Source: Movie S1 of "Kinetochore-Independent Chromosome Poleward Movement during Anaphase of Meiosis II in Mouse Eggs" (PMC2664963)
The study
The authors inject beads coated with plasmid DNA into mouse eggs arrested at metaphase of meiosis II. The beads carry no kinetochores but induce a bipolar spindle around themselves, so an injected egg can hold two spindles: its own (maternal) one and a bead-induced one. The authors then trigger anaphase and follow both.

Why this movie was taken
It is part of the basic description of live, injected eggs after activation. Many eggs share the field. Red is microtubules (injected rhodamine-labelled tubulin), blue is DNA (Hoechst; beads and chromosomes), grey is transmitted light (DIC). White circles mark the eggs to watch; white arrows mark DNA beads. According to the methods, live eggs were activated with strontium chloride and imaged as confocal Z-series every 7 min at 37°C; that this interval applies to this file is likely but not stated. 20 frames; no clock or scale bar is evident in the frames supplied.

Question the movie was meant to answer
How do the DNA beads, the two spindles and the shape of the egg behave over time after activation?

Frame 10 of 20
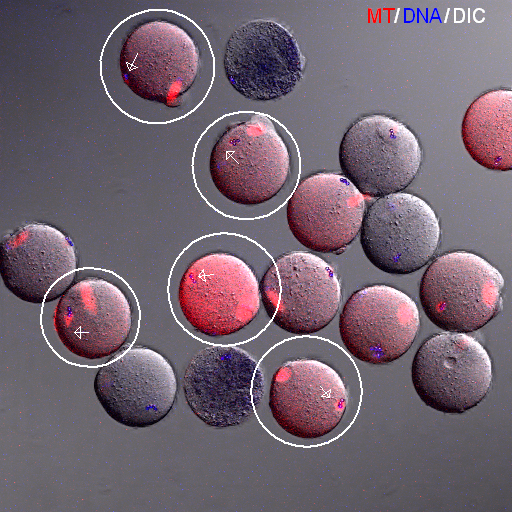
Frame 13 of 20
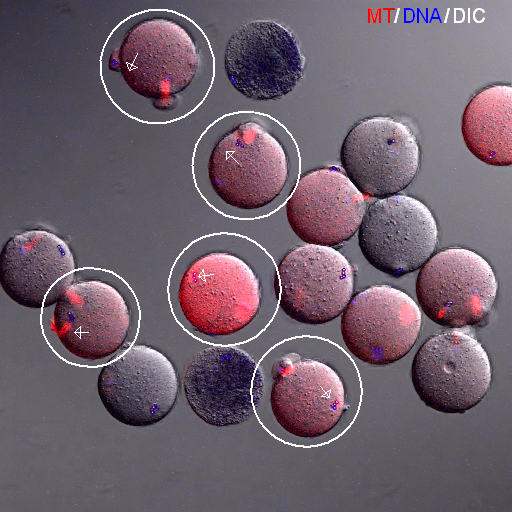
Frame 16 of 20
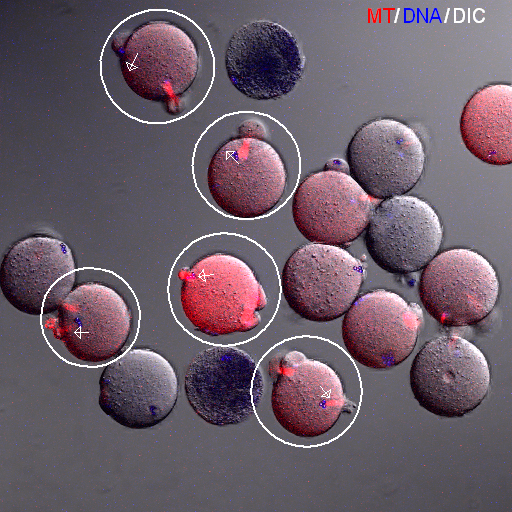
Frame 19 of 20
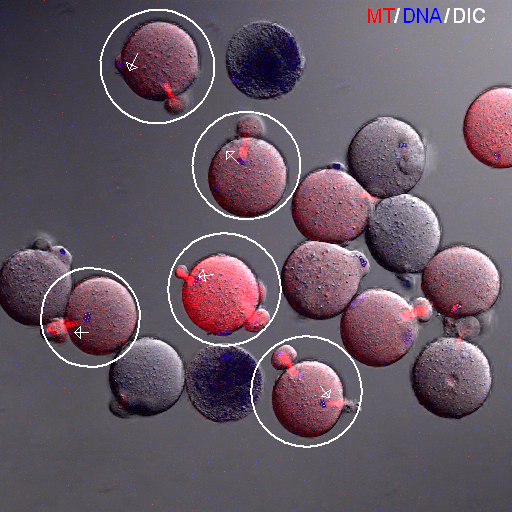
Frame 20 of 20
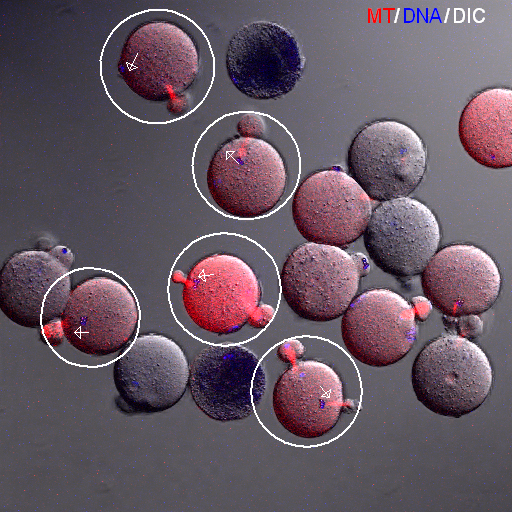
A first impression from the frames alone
Buds that take the bead DNA with them sink back, while buds that leave it behind persist. Seen: the top egg and the bridge egg each raise a rounded bud around the beads (about frames 11-17) that flattens by frames 18-20. The lowest and leftmost circled eggs start bead-side remodelling at a similar time (frames 11-13), send the beads inward, and keep a bead-free bud on a tubulin-filled neck to the end. The brightest egg does the same from frame 16. Inference: when beads go to the inner pole, the overlap microtubules lie across the neck; when they go outward, the remaining spindle lies inside the egg and the furrow has nothing to hold it. DNA destination would then set furrow stability through spindle geometry, not through DNA being in the bud. Two later bead-holding buds (brightest egg's neighbour, leftmost uncircled egg) survive to frame 20 but are only a few frames old, so they may not have had time to fail. The expelled cluster of a weakly labelled egg is a possible counterexample.

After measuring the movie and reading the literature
Two DNA-filled egg bulges sink, lacking clear spindles
In activated mouse eggs, two bulges that had swallowed injected DNA beads sank back (one fully, one partly); neither had an established spindle at the beads, which matches a failure the same laboratory had already described, so where the DNA went need not be the cause.

The cause of bud failure cannot be tested in this movie: there is no actin or midzone marker and filming stops early. What can be tested is whether bud fate follows bead direction, and whether spindles differed between eggs.

DNA lying under a mouse egg's surface makes the cortex bulge and, given time, builds a spindle whose midzone can cut the bulge off. The finding proposed that DNA destination decides whether a bud lasts. Of five eggs with bead-holding buds, two sink, one cluster stays outside and two are too young to judge. The top egg's dome grows from 0 px at frame 10 to 176 px at frame 16 and is 3 px at frame 20, while its maternal polar body persists. The bridge egg's beads reach 1.21 radii and return to about 1.0-1.07, but a low dome remains and the area measure did not confirm the fall. Three of three named eggs that keep their beads keep bead-free buds, one possibly mixed with maternal material. The weakly labelled egg expels its beads and they do not return, against the title.

The eggs differed before budding. Scaled to each egg's own brightest tubulin, the bead site in frames 2-8 scores 0.49-0.74 in the three eggs with lasting bead-free buds and -0.16 and -0.01 in the two that sink; in frames 9-13, 0.87-1.31 against -0.12 and 0.19. The weak egg scores 0.92, fragile because its label is dim, but it fits a spindle account rather than bead direction. Against my reading, the top egg does have a brief tubulin strip at frames 9-12, and another egg scores low early and high later, so a low early score does not alone exclude a spindle. Direction and spindle presence are confounded in five of the six eggs with a fate.

The proposed geometry fares badly: no spindle is seen inside either egg as its bud falls, and the source paper's Fig. 1B/1D show beads in the polar body with the spindle through the neck.

The best reading, inferred, is that the two sinking buds are chromatin-induced cones with too little spindle to finish cytokinesis. PMC2746308 reports that DNA beads raise such cones without spindles, that abscission needs a spindle, and that sperm cones regress; PMC3179692 reports caps without spindles in 23 of 49 injected eggs. What remains new is small: two bead bulges seen sinking live. In one egg, the neighbour, a bead-free bud is followed by a bead-holding one from the same cluster, a lead only.

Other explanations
1. First reader: bead direction sets stability because the midzone is left inside when beads go outward (about 0.07). Against: no spindle is seen inside the top or bridge egg as the bud falls (2 of 2); the weak egg's beads went out and stayed out; Fig. 1B/1D show beads in the polar body with the spindle across the neck and survivin in or near it. For: direction and spindle presence are confounded in 5 of the 6 eggs with a fate (2 sunk, 3 bead-free), so direction is not excluded as a contributor.
2. Weak or late bead spindle that starts cytokinesis and aborts (about 0.13). For: top egg tubulin at frames 9-12, gone by 14. Against: none detected in the bridge egg. This overlaps with the best explanation.
3. Ordinary collapse of a protrusion after its DNA moves inward, as in PB2 formation (PMC8448345; about 0.03). Against: in both sinking buds the beads are still in the bud when it begins to fall.
4. Rolling or focus change (about 0.02). Beads shift round the top egg's rim and transmitted light may be one plane; but the dome goes while beads stay sharp at the rim.

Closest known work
Nearest: PMC2746308 (opened). Without a spindle, sperm chromatin or DNA beads raise cones resembling polar bodies; sperm cones do not abscise and regress by pronuclear stage (data not shown); nocodazole turns maternal polar bodies into cones; beads given time to form a spindle make ectopic polar bodies. Left as new: only that two bead bulges are seen sinking live, 1 fully and 1 partly.
PMC3179692 (opened): cap protrusion is spindle-independent, furrowing needs a nearby midzone; 23 of 49 cortically injected eggs had a cap without a spindle. Differs: no regression passage found in what I read.
PMC8448345 (opened): in normal PB2 the protrusion over the internalized DNA collapses. Differs: maternal chromatin with a spindle.

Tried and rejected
Ring-median tubulin: noisy with missing values; replaced by a peak measure with rim controls (first run crashed) and then normalised per egg. That normalisation changed my view of the weak egg, which I had first grouped with the spindle-poor eggs. Gradient bud height saturated and is not used. Bud area is usable only for the top egg. Bead tracks were wrong for the brightest and second circled eggs and for the top egg at frames 1-2; the brightest egg's tubulin uses a fixed site. The right-hand egg's bead track is uncertain in early frames and its bud is hidden, so its fate is not counted. Second circled egg left out: beads lie beside the maternal spindle.

